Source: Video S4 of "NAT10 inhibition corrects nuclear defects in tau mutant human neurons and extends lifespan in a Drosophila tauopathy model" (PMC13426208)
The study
The authors grow cortical excitatory neurons from human iPSCs carrying the dementia-causing MAPT (tau) mutation IVS10+16, or from controls, and test what blocking NAT10, for example with the small molecule Remodelin, does to the nucleus and to microtubules.

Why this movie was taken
It is an example of the live imaging used to track microtubule growth. The neurons are from patient B (label "MAPT IVS10+16 B") and express EB3-GFP from the neuron-specific Synapsin1 promoter, shown in grey. EB3 binds microtubule tips, so its moving signal is used to follow microtubule growth. Two panels, different cells: left, vehicle (DMSO); right, Remodelin (7.5 µM in the methods), 24 h treatment, neurons about 100-120 days in culture. Single-plane confocal images, 63x objective, acquired at 1 frame per second; analysed movies covered 150 s. No clock or scale bar is visible; the playback rate relative to real time is not stated.

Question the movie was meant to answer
Does Remodelin treatment affect microtubule growth in these neurons, as seen in the EB3-GFP signal?

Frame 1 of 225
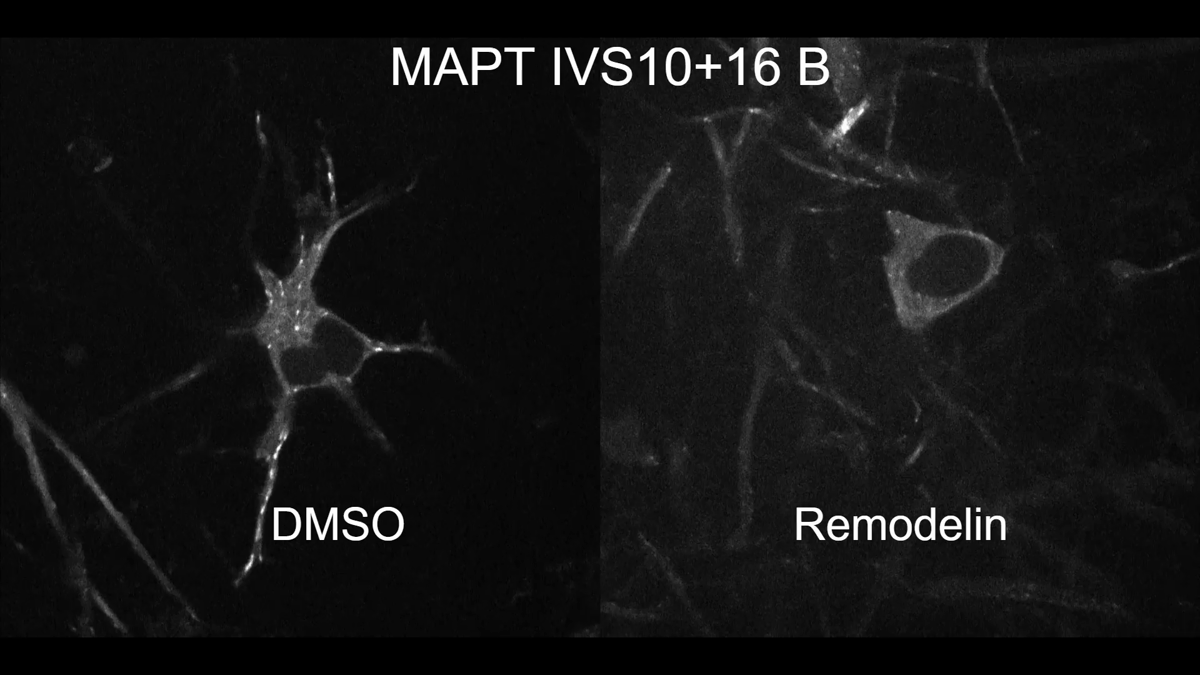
These human cortical neurons, which carry a tau splice mutation known to raise four-repeat tau, are building microtubules, the tracks for transport and the struts that shape neurites and press on the nucleus. Tubulin adds mainly at plus ends. EB3 binds the freshly added lattice there and leaves as it matures, so a growing tip carries a short EB3-GFP comet that fades when growth stops, while unbound EB3 fills the cytoplasm as haze. The experiment asks whether a day of Remodelin, used to block NAT10, changes this growth.

The vehicle-treated neuron appears to have many growing ends: short EB3 streaks dot the cytoplasm beside the nucleus and line up along several processes, densest in one long neurite. Its EB3-poor nucleus has an uneven outline, indented where it meets the comet-rich cytoplasm. In tau-mutant neurons, microtubules have been reported to deform nuclei, but one optical section cannot show that here.

The Remodelin-treated cell body holds mostly diffuse EB3 with only faint puncta around a smooth, oval nucleus, although surrounding neurites carry some brighter streaks. Fewer growing ends is one explanation; lower reporter expression or a different focal plane are others. A still cannot give growth speed or direction.

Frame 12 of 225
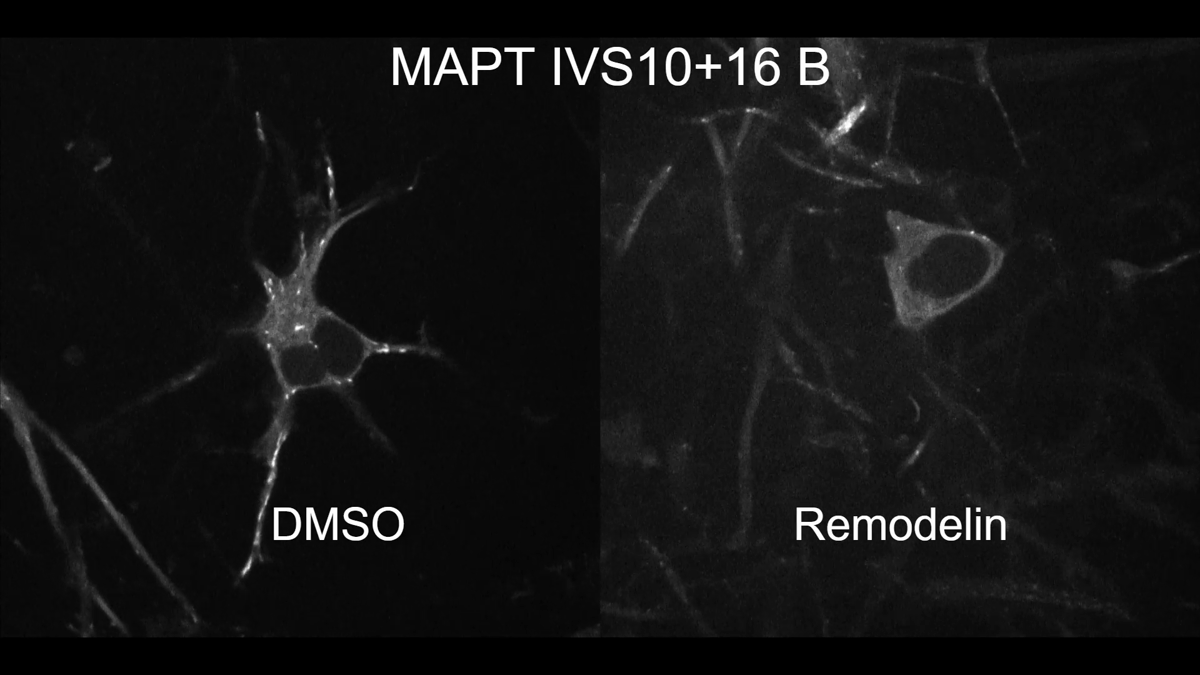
The vehicle-treated neuron is growing microtubules outward along its processes and right against its nucleus. EB3 comets in the long neurite and in the beaded process beyond the nucleus already advance away from the cell body, as expected for plus ends extending the tracks outward. One cytoplasmic comet does the opposite and heads toward the nucleus, so the cell body holds ends of mixed direction. An EB3 punctum also appears at the tip of the cytoplasm pressing into the nucleus, then stays close to that spot. The indentation deepens around it, from about a sixth to nearly a quarter of the nucleus's length. A growing end meeting the envelope could push or simply fill an existing narrow fold, and a slight focus shift could add to it, so force is not shown. Nearby, a bright EB3 spot stays in place while a streak lengthens from its side, unlike a lone travelling comet. It may be an organising site such as the centrosome, though no marker identifies it.

The Remodelin-treated neuron is not devoid of growing ends: small EB3 puncta line the thin cytoplasm over one side of its nucleus, which stays oval, and one beside the opposite nuclear edge shifts slightly. Most of its EB3 remains diffuse.

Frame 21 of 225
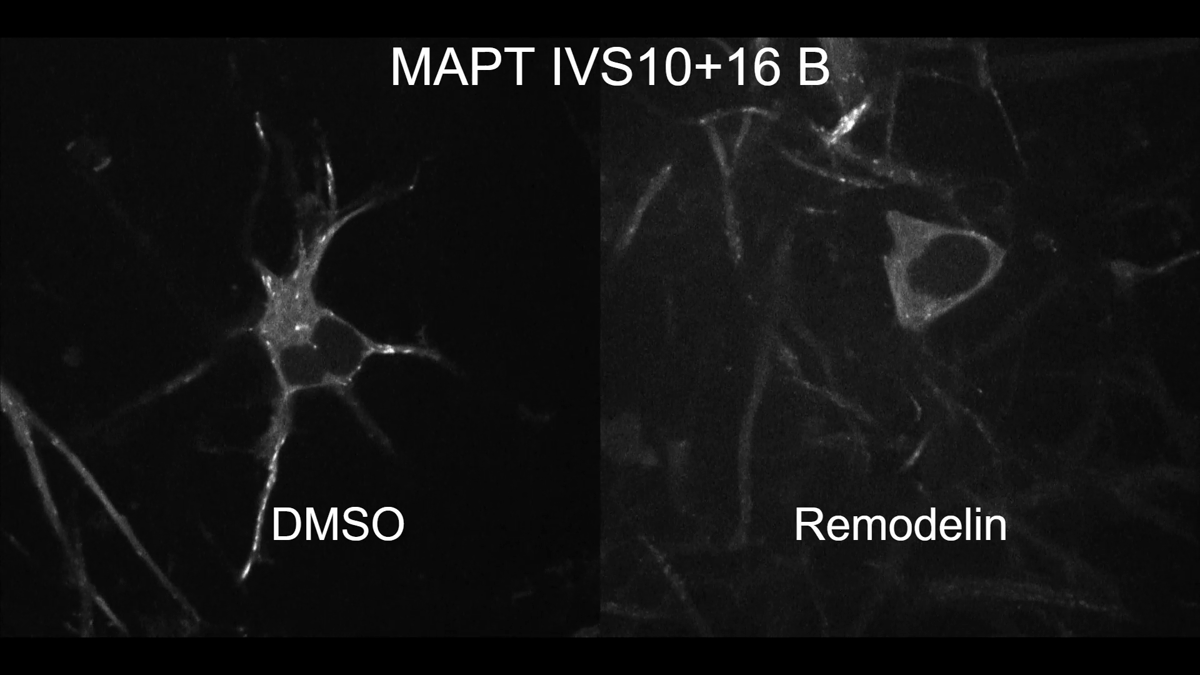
The vehicle-treated neuron keeps extending its microtubules without obvious change in cell shape. EB3 puncta rearrange along the nuclear rim, where a short streak on the side away from the main cytoplasm gives way to a row of smaller spots. Comets in the long neurite and in the beaded side process move on steadily away from the cell body. The bright perinuclear spot stays in place at nearly constant brightness while the streak beside it shortens. That fits a lasting site with growth coming and going around it better than a brief crossing of comets, although a fixed EB3 deposit with passing ends is not excluded.

The punctum at the nuclear indentation has barely moved, while ends in the neurites travelled visibly. It is probably stalled, seen end-on or a persistent EB3 spot. The indentation keeps its depth while the punctum sits there, which is compatible with a stalled end holding a fold open, but also with a fold that was there anyway.

In the Remodelin-treated neuron, the puncta along the thin cytoplasm become less distinct and the nucleus stays oval. The few spots in its cell body move little compared with the vehicle comets.

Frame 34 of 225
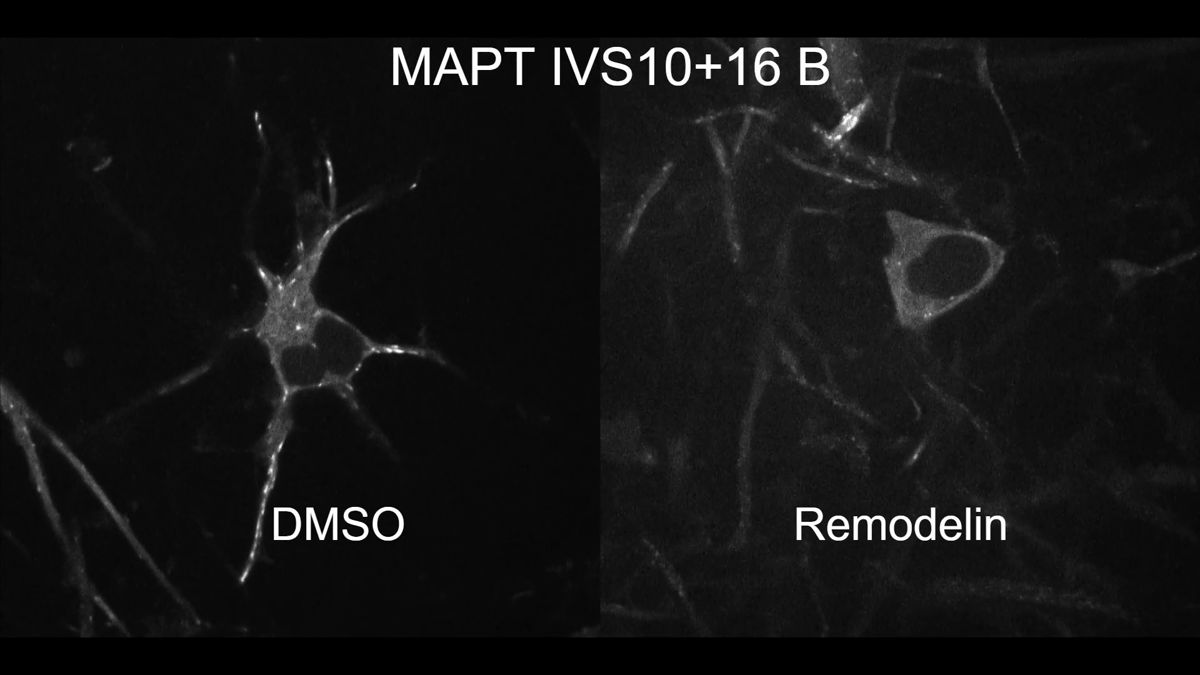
The vehicle-treated neuron keeps its microtubule ends advancing while the cell keeps its shape. EB3 streaks gather at the corner of the cytoplasm beside the large process, and one comet moves out along the faint process on the other side. The long neurite stays densely beaded, and its beads move away from the cell body rather than flickering in place, so growth there is outward. In many axons plus ends point outward in this way, so this neurite may be the axon, but nothing marks it.

The bright perinuclear spot is now compact, without its side streak, and as bright as before. The punctum at the indentation becomes faint by the end without travelling away. This argues against a permanent EB3 deposit there; a stalled end losing EB3 or a small focus change would fit. On the opposite side, a wedge of EB3-containing cytoplasm lies against the nucleus near a thin process. EB3 brightens at its base, but no comet is seen running into the nucleus, so nothing shows a push.

The Remodelin-treated cell body still shows only faint puncta around an oval nucleus. One of them creeps along the nuclear side of the broader cytoplasm, which points to some slow growth or slow movement of an EB3-bearing spot.

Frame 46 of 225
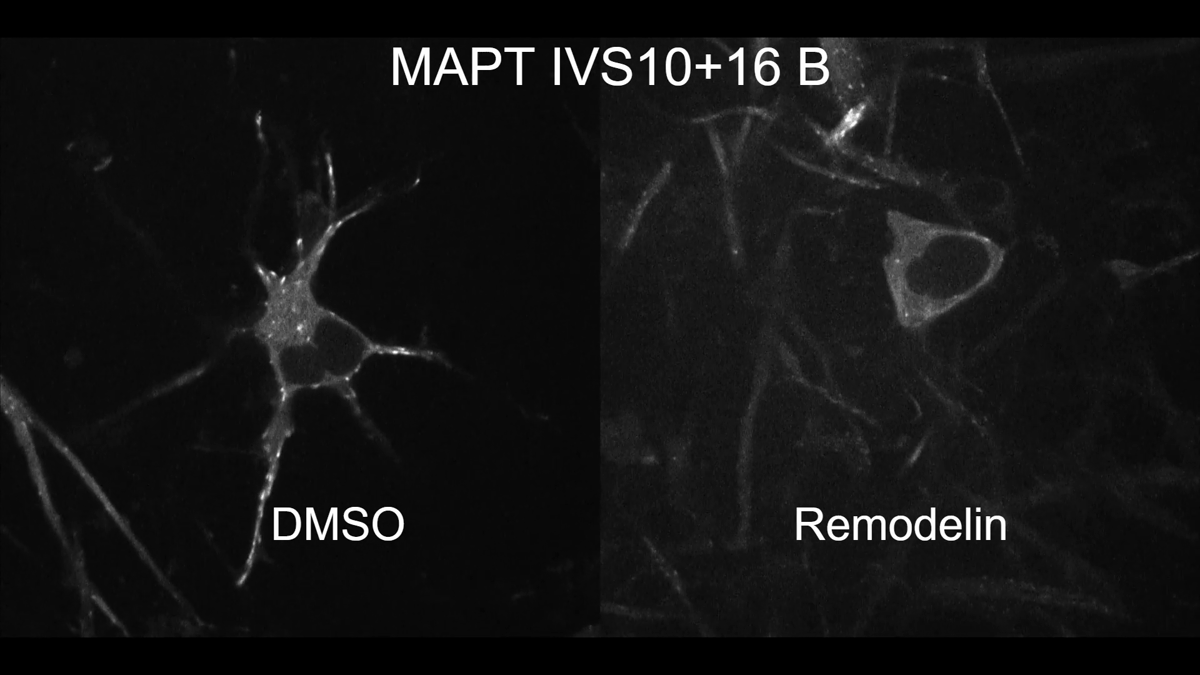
The vehicle-treated neuron sends growing microtubule ends from its cell body into its processes, while a compact EB3 spot near the nucleus holds its place. One comet starts where the nuclear rim meets the long neurite and moves into it. Another passes from the far nuclear rim, beside the wedge, into the thin process. Both supply their process with new track from the cell-body side. Small puncta beside the perinuclear spot appear and shift, but the spot itself keeps its place and most of its brightness. A lasting EB3-binding site, possibly the centrosome, fits this, but nothing marks it as such.

The nuclear indentation becomes blunter now that the punctum at its tip is gone. That order would fit an end relaxing its hold on a fold, but without a force measurement a focus change is as likely. The wedge on the opposite side persists.

The Remodelin-treated neuron shows little change: an oval nucleus, diffuse EB3 and a few weak puncta. One still creeps beside the nucleus, more slowly than the comets of the vehicle-treated neuron.

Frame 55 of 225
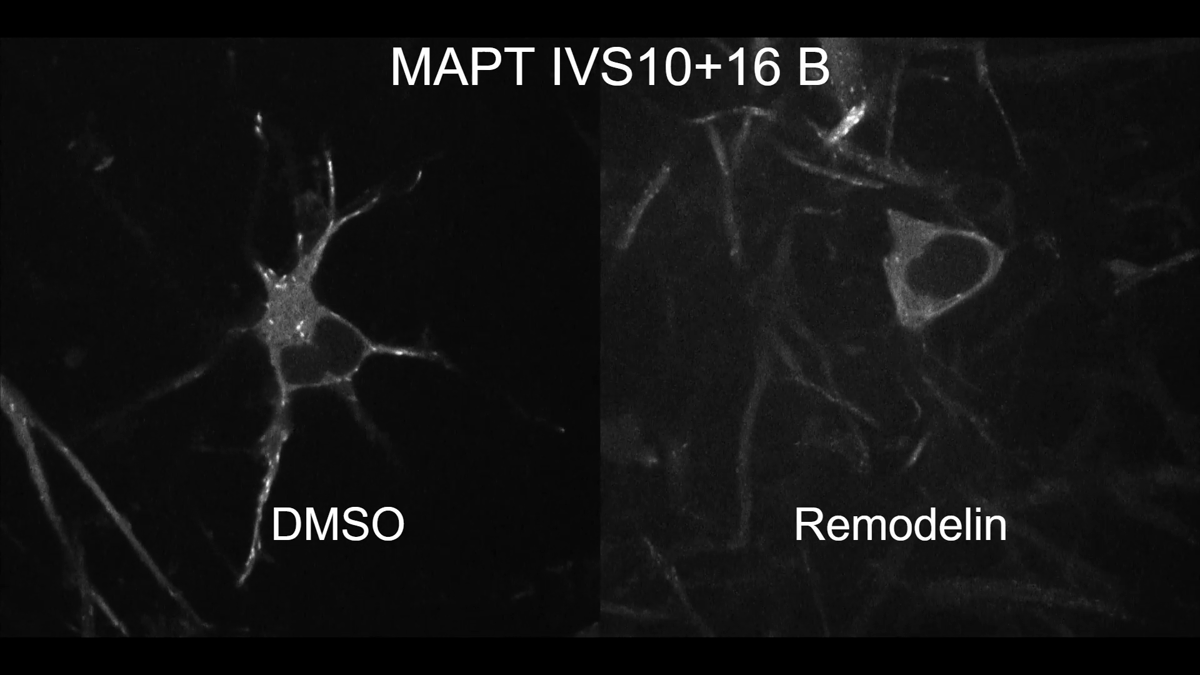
The vehicle-treated neuron keeps microtubule growth concentrated around the persistent EB3 site beside its nucleus. One streak lengthens from the site toward the upper nuclear rim, and separate puncta lie between the site and the nuclear indentation. Growth repeatedly forming around a local organising site explains this better than one fixed EB3 deposit, though the centrosome remains a guess. In the long neurite, the comet that entered from the rim continues outward.

Along the far nuclear rim, the distinct puncta seen earlier largely fade, and the wedge of cytoplasm there flattens slightly. The indentation facing the main cytoplasm becomes a little shallower, although puncta lie next to it, so EB3 close by does not by itself deepen it. An EB3 punctum becomes visible far out at the end of a very faint process, which suggests growing ends, or EB3-rich cytoplasm, at a distal tip.

The Remodelin-treated cell body stays mostly diffuse, with a few weak puncta. Its nuclear edge facing the broader cytoplasm is slightly uneven but holds its shape.

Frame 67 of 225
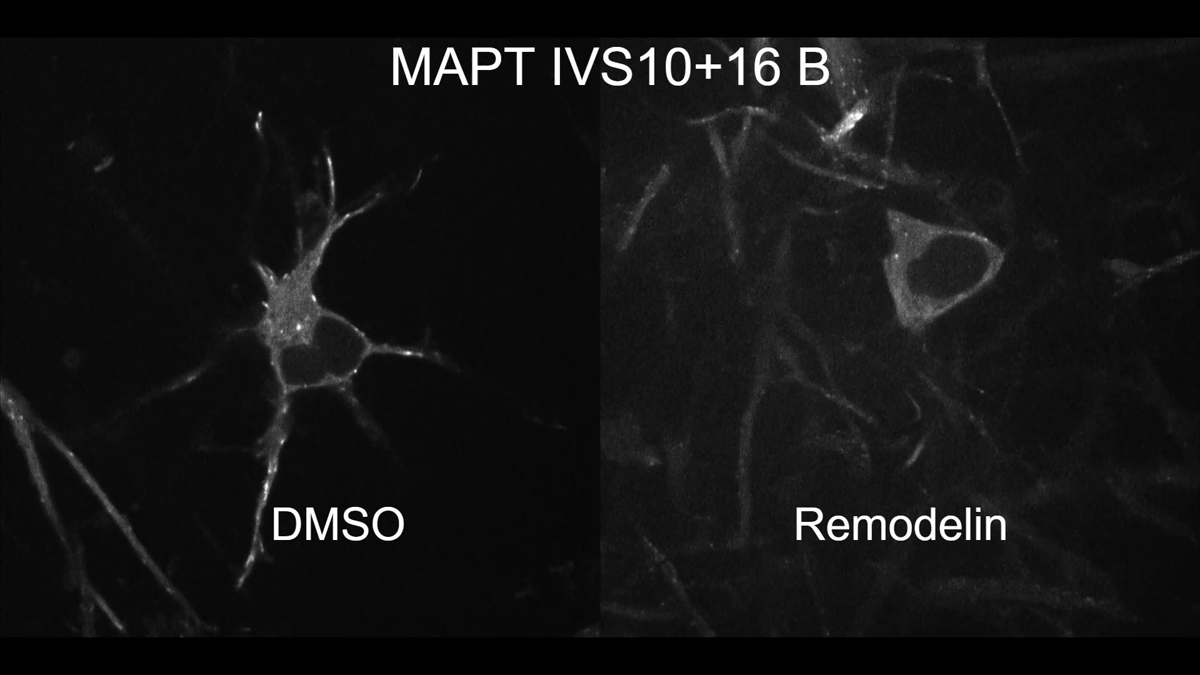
The vehicle-treated neuron now shows a growing microtubule end leaving its persistent EB3 site for the nucleus. One punctum beside the site moves away from it to the rim of the nuclear indentation. The indentation does not deepen when it arrives, so this contact gives no sign of a push. The rest of the cluster thins to one bright core with weaker neighbours. A core that stays while ends leave it fits a local organising site, probably the centrosome; the Golgi is another candidate, since in fly neurons comets arise from it (PMC7394546).

A punctum also appears where the main cytoplasm narrows into the nuclear rim and moves along the cell edge toward the large process, brightening as it goes, as expected for an end growing under the cortex. Comets continue outward in the long neurite. The distal punctum dims and shifts slightly back toward the cell.

The Remodelin-treated neuron shows weak puncta that change little in position over this interval, and its nuclear contour is essentially unchanged.

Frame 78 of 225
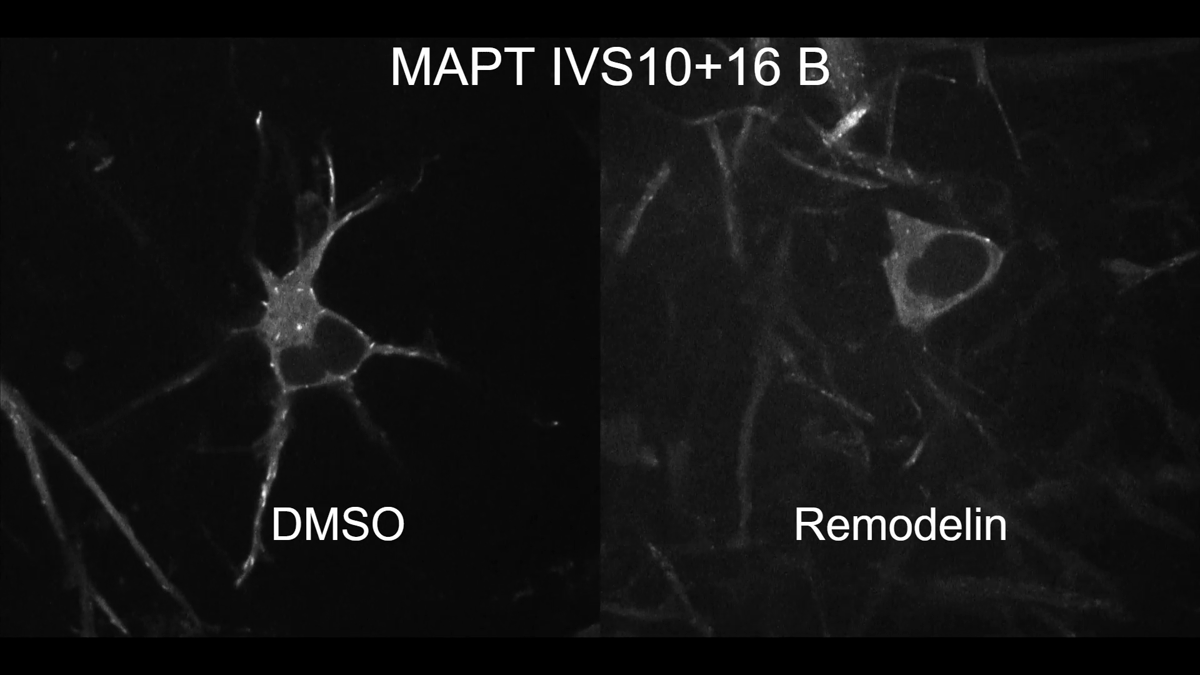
The vehicle-treated neuron keeps growing microtubules outward across its cell body while its persistent EB3 core stays in place. One punctum on the core's side facing the faint process moves steadily farther from it, the direction expected of an end growing out from an organising site, although it is first seen some way from the core. New puncta also appear elsewhere in the cytoplasm, so growth is not confined to the core. The punctum at the cell edge keeps moving from the neck toward the large process, and another comet advances along the outer part of that process. The distal punctum brightens again, but closer to the cell body than before, so the tip of that process is probably pulling back, or an end there is growing inward. The nuclear indentation and opposite wedge persist.

The Remodelin-treated neuron shows clearer puncta: one beside its nucleus and others in the pointed corner of its cytoplasm. The corner puncta shift slightly along the cytoplasm. EB3 therefore still binds ends that move, but these cover less distance than the vehicle comets in the same interval.

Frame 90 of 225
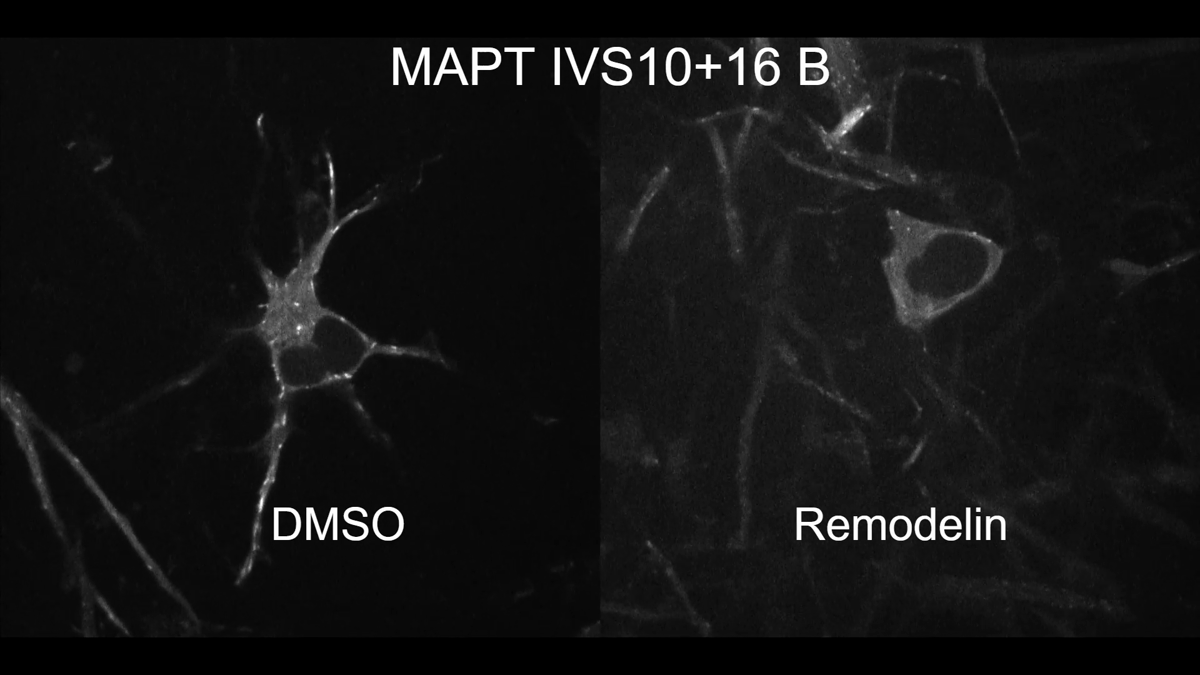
The vehicle-treated neuron now shows more growing microtubule ends where its cell body leads into the long neurite. One punctum on the nuclear rim there becomes a short row by the end of the interval. Beyond it, the comet that entered from this junction keeps moving outward, so the cell body does feed this neurite with new track. The rim puncta behind it mostly hold still, probably as paused ends.

The EB3 core beside the nucleus stays bright and fixed while weaker puncta around it change, still consistent with a lasting organising site. The punctum at the cell edge moves farther toward the large process. Far out, the distal punctum dims to a faint streak and again lies nearer the cell body, which favours a tip drawing back over a lasting deposit. The two-lobed nucleus changes little.

In the Remodelin-treated neuron, the punctum beside the nucleus weakens, while two in the pointed corner creep on by small steps. The cell body stays mostly diffuse, and such movement as it shows is slow.

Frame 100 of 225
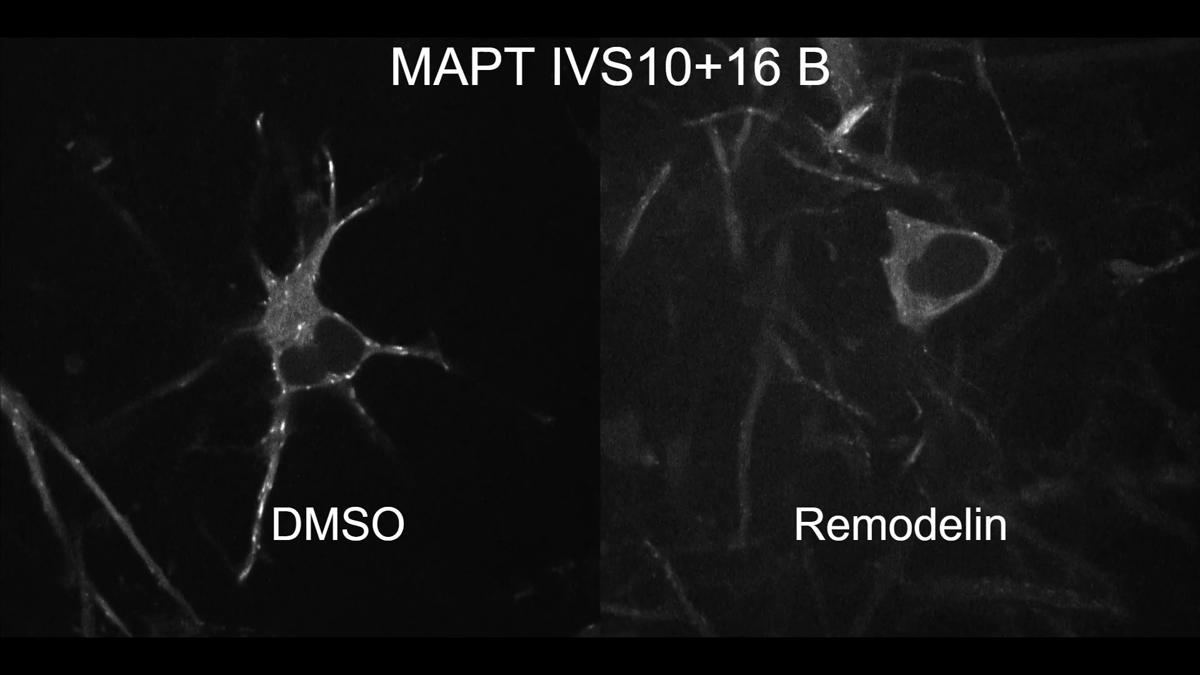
The vehicle-treated neuron keeps growing microtubules along its far nuclear rim, and growth now also shows in the thin process beside it. EB3 puncta stay clustered on the rim near the base of that process, while a streak moves outward within the process. Ends entering from the rim would explain this, as would growth starting at the base.

The perinuclear core keeps its brightness and place, and a punctum beside it starts to move off toward the near nuclear rim. Elsewhere, one comet advances through the cytoplasm toward the corner beside the large process, and another fades early without a clear run. On the upper nuclear rim a comet moves the opposite way, from the side process back toward the main cytoplasm, so not every plus end here points outward. The nucleus stays indented facing the core, slightly less deeply than before, with no sign that its shape follows growth nearby.

The Remodelin-treated neuron is essentially unchanged: diffuse EB3 and a few puncta, one of which moves slowly through the pointed corner of its cytoplasm.

